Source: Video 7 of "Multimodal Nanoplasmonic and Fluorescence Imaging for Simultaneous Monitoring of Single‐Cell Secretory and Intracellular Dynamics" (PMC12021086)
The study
The authors built a microscope that images single living cells on a gold nanohole array sensor, combining label-free plasmonic imaging of secreted molecules, multichannel fluorescence of the cell interior, and bright-field imaging of cell shape.

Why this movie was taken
It is the bright-field channel of the protein production and secretion experiment. A single CHO cell (ExpiCHO-S), transiently transfected to make intracellular EGFP and secreted human IL-12, was dispensed into an open-top PDMS microwell (sensing wells are 150 µm in diameter) on a sensor coated with anti-IL-12 antibody, and kept at 37 °C. Greyscale, single panel, no fluorescence or secretion signal shown. The solid white line is the cell boundary found by deep-learning segmentation; the dashed white circle is not explained but probably marks the well area used for analysis. One frame every 15 min; the printed clock runs from 0 to 630 min. No scale bar.

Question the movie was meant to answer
How do the cell's outline, size, position and overall state change over the recording, and can the segmentation follow them?

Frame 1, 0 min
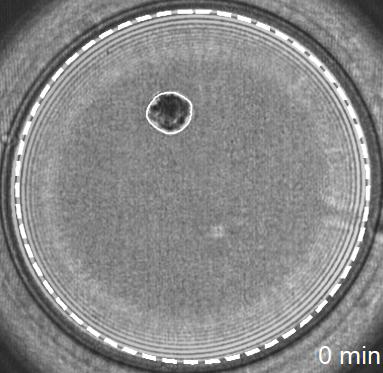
A single ExpiCHO-S cell sits in its own microwell as a small secretory factory. Its transiently delivered plasmids are transcribed in the nucleus, and the two products then part ways. EGFP is made on free ribosomes and stays in the cytosol, whereas IL-12 is made at the rough ER, where its two subunits are folded and joined, then passes through the Golgi and leaves in vesicles that fuse with the plasma membrane. Released IL-12 should diffuse to the anti-IL-12 antibody on the gold floor. Neither product is visible in this unlabelled channel, which instead asks whether the producing cell stays intact, grows, moves, divides or dies.

At the start the cell is single, compact and rounded, lying off-centre in the well with open floor around it. ExpiCHO-S is a suspension-adapted line, so a round body without lamellipodia is its normal form and not by itself a sign of stress. If the dashed circle matches the 150 µm well, the cell is roughly 18 µm across, large but plausible for a transfected CHO cell. Its closed, slightly angular outline suggests an intact membrane, and its dark, grainy interior fits a cytoplasm dense with organelles and vesicles, though bright-field alone cannot prove viability. The segmentation follows the edge closely.

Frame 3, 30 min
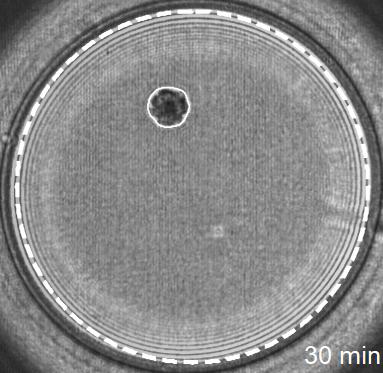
The cell stays a single, intact, rounded body, but its cortex is active. Its outline goes from slightly wide to a clearer oval at 15 min, with the long axis turned by about 50°, then back to a nearly round, faintly scalloped form. Shape changes on this scale probably reflect shifting actomyosin tension under the membrane, although a loosely held cell rolling over would also present a new profile.

The cell shifts about 2 to 3 µm toward the nearer well wall, mostly in the first 15 min, then holds its place. Without a lamellipodium or sustained direction, this fits settling or weak, shifting contact with the antibody-coated floor better than crawling. The interior grain is also rearranged, as expected from organelle movement or rotation.

The outlined area falls by about 6%, which could come from rounding, focus or segmentation and is not evidence of true volume loss. The segmentation follows the cell through both shapes.

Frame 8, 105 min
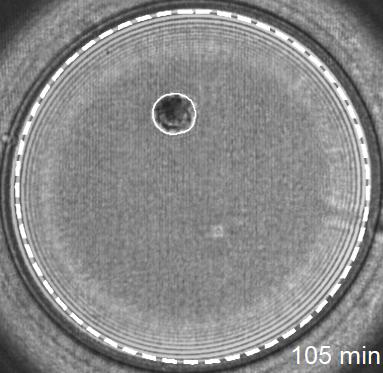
The cell keeps remodelling its surface without dividing, spreading or losing its closed boundary. It bulges into a polygon at 45 min, stays sharp-cornered at 60, has one flattened side at 75, becomes oval at 90, and ends smooth and nearly round. Because the corners come and go between frames, they probably reflect shifting cortical actomyosin tension or small blebs swelling and retracting, with rolling also contributing.

The cell wanders in uneven steps of up to about 3.5 µm, reversing direction, and ends about 4 µm from its 30 min position, nearer the well centre. This supports weak, unstable attachment over directed crawling.

The cytoplasm is now visibly asymmetric, with a dense mass on one side and a paler, curved band opposite. Organelles may have regrouped around the nucleus, or the cell may have turned; the nucleus cannot be identified here. Projected size swings between about 17 and 18.5 µm and ends near 18, so there is no clear growth. The segmentation follows the main body but may miss a tiny surface bump at 75 min.

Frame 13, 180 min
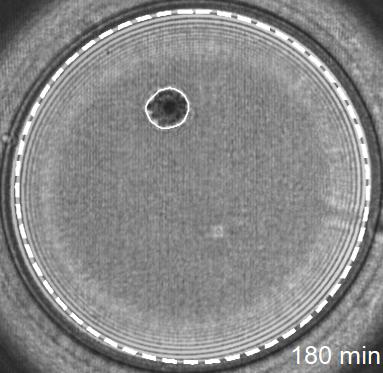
The cell is still a single rounded body that neither divides nor spreads, and its cortex keeps deforming and relaxing. It becomes pointed at 120 min, compact and rounder at 135, broader at 150 and smaller and only slightly oval at 165, then bulges on one side at 180. Pale pockets along that bulge may be small blebs, in which cytoplasm pushes out ahead of the organelles, although the outline could also be bridging shallow surface notches.

The asymmetric dense mass and pale band do not persist. The interior is rearranged between frames and ends with a dark spot near the centre, which could be clustered organelles, the nuclear region or focus. Rolling of a weakly held cell would explain both the changing interior and profile, probably alongside actomyosin activity.

The cell jumps nearly 4 µm toward the wall by 120 min, creeps farther by 150, then jumps back by nearly 4 µm at 165. It still ends about 3 µm nearer the wall, within 1 µm of its 30 min position, so its earlier drift was not directed travel. Projected size fluctuates without sustained growth.

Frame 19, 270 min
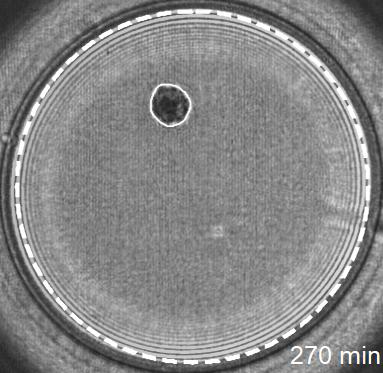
The cell enters a quieter spell, still single and closed, with no cleavage furrow, spreading or collapse. The bulge relaxes by 195 min, when pale pockets lie along a different edge. By 210 min these have gone, leaving a slightly smaller, cornered oval. Loss within 15 to 30 min fits small blebs retracting as actomyosin rebuilds beneath the membrane, though rolling could also carry one pocket to a new side. The cell then stays nearly round until 240 min and becomes gently angular again by 270.

It shifts about 2.5 µm toward the well centre at 195 min and returns by 210. Later steps are only about 1 µm or less, with a net change near 2 µm, so contact with the floor may be temporarily steadier.

The dark centre lasts to 210 min, then gives way to broader, patchy darkness, consistent with organelle rearrangement, turning or focus change. Projected size shows no sustained growth. The segmentation follows the body, but at 195 min cannot settle whether the pale edge is bleb or bridged gap.

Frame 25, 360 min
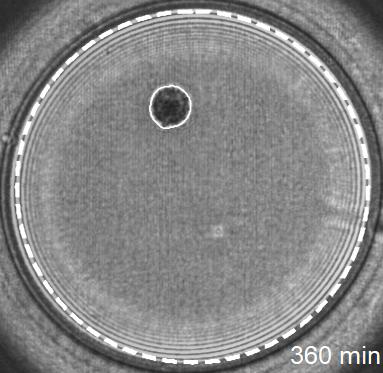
The quiet spell deepens: the cell holds a nearly circular outline from 285 to 345 min, apart from slight widening at 300, so tension around its cortex is probably more even than during the earlier bulging. By 360 min a small corner has formed on the side away from the nearest well wall. Dark cytoplasm reaches close to its tip, so it could be a local protrusion or a point of contact with the floor, but one frame cannot tell them apart.

The cell stays within about 2 µm and ends less than 1 µm from its starting position, which supports the steadier contact suggested earlier. Its interior forms a dark centre, ringed by a paler zone around 315 min, then becomes patchy again. Centrally gathered organelles are possible, but focus could produce the same rings.

Rounding alone does not indicate mitosis here: no furrow or sustained growth appears, and projected size stays near 17 µm, about what it was over the previous few hours. The segmentation follows both the smooth outline and the new corner.

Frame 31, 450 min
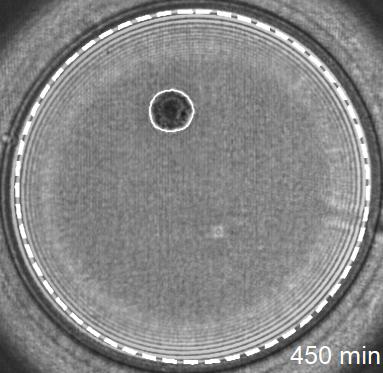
The quiet spell ends: the cell, still single and closed, goes back to brief, local deformations. The corner seen at 360 min is gone by 375, as the body shifts about 3 µm in the direction it pointed. That fits a protrusion or contact pulling the cell, but about 2 µm of the shift is reversed by 390, so it was not sustained crawling. The steadier contact suggested earlier was therefore only temporary, although later steps are again about 1 µm.

New points form on the wall-facing side at 405 min and at two opposite ends at 435, each smoothing within one frame. Such short-lived shapes at changing sites fit fluctuating cortical actomyosin tension, with rolling still possible.

By 450 min a dark centre has a paler surround and a dark granule to one side, possibly clustered organelles and a large vesicle, though focus contributes. The cell also begins to look larger. Its outline encloses on average about 7% more area than from 285 to 360 min, and almost every frame matches or exceeds the largest of that spell. This could be the start of real growth, but flattening on the floor would do the same and the change is still small. No cleavage furrow appears, and the segmentation follows each shape.

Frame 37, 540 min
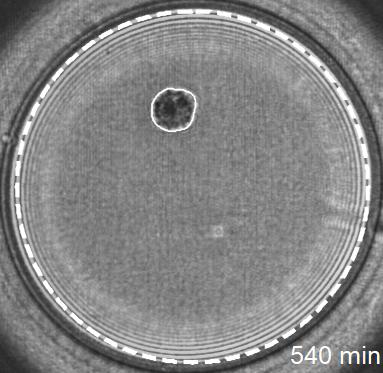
The cell goes through another round of cortical deformation while it keeps enlarging, without spreading or dividing. It tapers to a blunt point by 465 min and lengthens into an oval along the same axis at 480, before rounding up by 495. After staying rounded to 525 with only slight corners and widening, it forms a broad corner beside a shallow dent at 540. That one-sided dent, without an opposing furrow, fits local contraction next to a bulge better than cytokinesis.

The dark granule, or similar ones, lies near the pointed end at 465 to 480, moves to the flank by 510, is indistinct at 525, and may be the larger dark mass under the new corner at 540. If these are one body, its progress around the periphery favours rolling, although vesicle transport or focus could also explain it.

The cell moves about 2.5 µm at 480 and again at 495, but ends only about 1 µm from its start, still weakly held. Its outlined area averages about 6% more than in the previous 90 min and 14% more than from 285 to 360, so equivalent diameter has risen from about 17 to over 18 µm. The rise persists through pointed and round shapes alike, which favours growth over a passing deformation; if the cell stayed near-spherical, its volume rose by about a fifth. Height is not seen, so flattening is not excluded. The segmentation follows even the dent.

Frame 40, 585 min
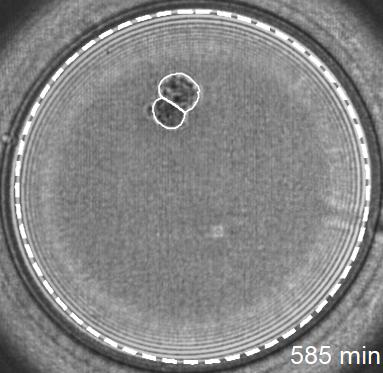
The cell has most likely divided: between 570 and 585 min the single body becomes two rounded lobes pressed together. The corner and dent of 540 smooth out first, and by 555 to 570 the body is nearly circular, paler inside and about 19 µm across, its largest yet. In other mammalian cells, suspension types included, volume rises by 10 to 20% in early mitosis and falls back in anaphase (PMC6534395), so the last enlargement could be mitotic swelling on top of growth. The round outline alone says little, because this cell is round anyway. Neither chromosomes nor a furrow is seen, but in other mammalian cells furrowing takes only minutes, so it could fall between frames.

The lobes' combined projected area is only about 11% above the mother's. Two fully rounded, separate daughters of unchanged total volume should cover about 25% more, so the lobes are probably still squeezed together or partly overlapping. The full-sized body has been replaced by two smaller ones, which argues against a second cell arriving. The daughter nearer the wall has about 1.6 times its sister's projected area; unequal division, overlap or tilt could each explain that. Both should inherit plasmid and secretory organelles.

The segmentation now outlines two cells, but its line hides their boundary, so abscission cannot be judged. It also omits a small dark bump beside the smaller daughter, possibly a bleb.

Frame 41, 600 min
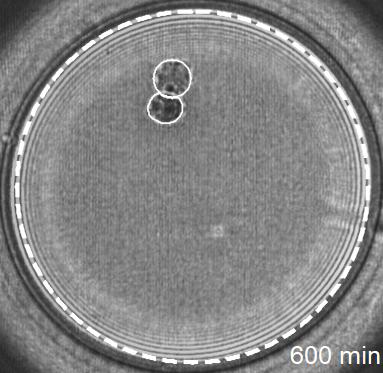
The division reading grows stronger: the daughters are rounding up separately and pulling apart, as expected when each new cortex tightens around its own cytoplasm. The daughter nearer the wall changes from an angular lobe to a nearly perfect circle about 16 µm across, while its sister becomes a squat oval. Their centres move from about 11 to 13 µm apart, mostly because the larger daughter shifts about 6 µm toward the wall. Their shared border shortens, but they still touch. A midbody bridge may link them, or simple adhesion may hold them; bright-field does not show whether abscission is complete.

The border now curves into the smaller daughter, which could mean higher tension in the larger cell or partial overlap. Their combined projected area has risen to about 22% above the mother's, close to what one sphere split in two at constant volume predicts. The smaller daughter gains most of it, so the size ratio falls from about 1.6 to 1.4; squeezing or overlap therefore probably exaggerated the first difference, though some inequality may be real. The bump beside the smaller daughter is no longer separate, so it was probably a bleb that retracted or merged with the body. A dark mass in the larger daughter near the border could be organelles or a reforming nucleus. The segmentation keeps the two cells distinct.

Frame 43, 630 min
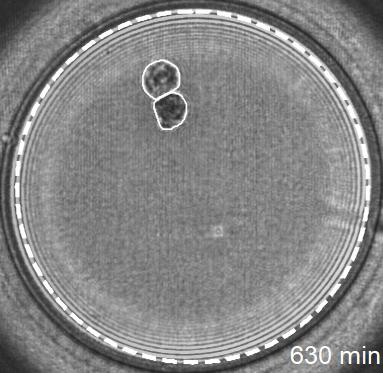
The daughters stay paired to the end of the recording, pivoting around each other instead of separating. They barely move until 615 min, then by 630 the larger shifts about 5 µm and the smaller about 3 µm the opposite way, turning their axis by roughly 35° with centres still about 14 µm apart. Such coupled turning fits adhesion or a remaining midbody bridge on a floor that holds them weakly; abscission still cannot be judged.

Their curved border becomes nearly straight, so cortical tension is probably more balanced, though turning also changes the view. The smaller daughter develops corners, then a blunt taper away from its sister, like the mother's earlier deformations. The larger daughter's dark mass lies on the far side at 615 and gives way to a mottled centre, so rolling or organelle rearrangement is likelier than a settled nucleus.

Their size difference largely closes: the larger daughter has only about 1.1 times its sister's projected area at 615 and 630 min, or roughly 15.5 against 14.5 µm across. That leaves little support for a strongly unequal division. Together they cover about 27% more area than the mother, as a near-even split of one sphere at constant volume predicts. Both outlines stay closed, without collapse, and the segmentation keeps them separate.

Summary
A transfected ExpiCHO-S cell makes cytosolic EGFP and should send IL-12 through the ER and Golgi to the anti-IL-12 floor; bright-field shows neither product, only the cell's physical state. If the circle marks the 150 µm well, the cell fluctuates around 17 to 18 µm until about 345 min, then enlarges to about 19 µm by 555 to 570, roughly 20% more projected area. Its outline bulges, forms corners and relaxes within 15 to 30 min, probably through cortical actomyosin and small blebs, with rolling also contributing. Activity eases around 210 to 345 min, then returns. Steps of up to about 4 µm repeatedly reverse, fitting weak attachment rather than crawling.

The cell is nearly circular at 570 min and is two lobes at 585, most likely by division, although no furrow or chromosomes are seen. The daughters round up separately by 600 min, even out in size by 615, then pivot as a touching pair until 630. Adhesion or a midbody bridge could hold them; completed abscission cannot be judged.

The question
The movie answers this clearly for outline and position, and partly for size and state. The cell changes shape repeatedly (0, 180 and 360 min) and wanders locally. Its projected size shows no trend for nearly six hours, rises steadily from about 345 to 570 min, and then splits between two cells by 585. Closed outlines without collapse and a division suggest survival, but bright-field cannot prove viability, health or productivity.

The segmentation follows the body throughout and separates the daughters from 585 to 630 min. Its limits are fine features: it may miss a bump at 75 min, cannot settle the pale edge at 195, and omits a small bump at 585. Its line also hides the daughters' junction.

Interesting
First, the cell enlarges only in the last three to four hours before dividing. If it stayed near-spherical, volume rose by about a third, more than the 10 to 20% mitotic swelling known in other mammalian cells (PMC6534395), so growth before mitosis probably contributed. The paired EGFP and IL-12 movies of this cell show both signals already climbing during the earlier flat spell, so production did not wait for enlargement. Another cell in the study (Video 10) enlarged by about 20% in ten hours and was still single at 20, so enlargement alone does not predict division. Confidence is moderate, because height is unseen. Volume imaging with a cell-cycle reporter, comparing transfected and mock cells, would test this.

Second, the daughters look unequal at first but converge. The larger has about 1.6 times its sister's projected area at 585 min and only about 1.1 times at 615 to 630, and EGFP in the paired movie moves from about 1.6:1 to nearly 1:1. Squeezing or overlap at first is the simplest explanation; cytoplasm passing through an open bridge is a more speculative one. The daughter nearer the wall stays paler throughout, which height or focus could cause. Confocal imaging with a membrane marker every minute would decide.

Third, cortical activity alternates between restless and quiet spells. This could reflect changing contractility or attachment; confidence is low from one cell and 15 min sampling. Faster imaging with an F-actin or myosin reporter, with and without myosin inhibition, would separate contraction from rolling.

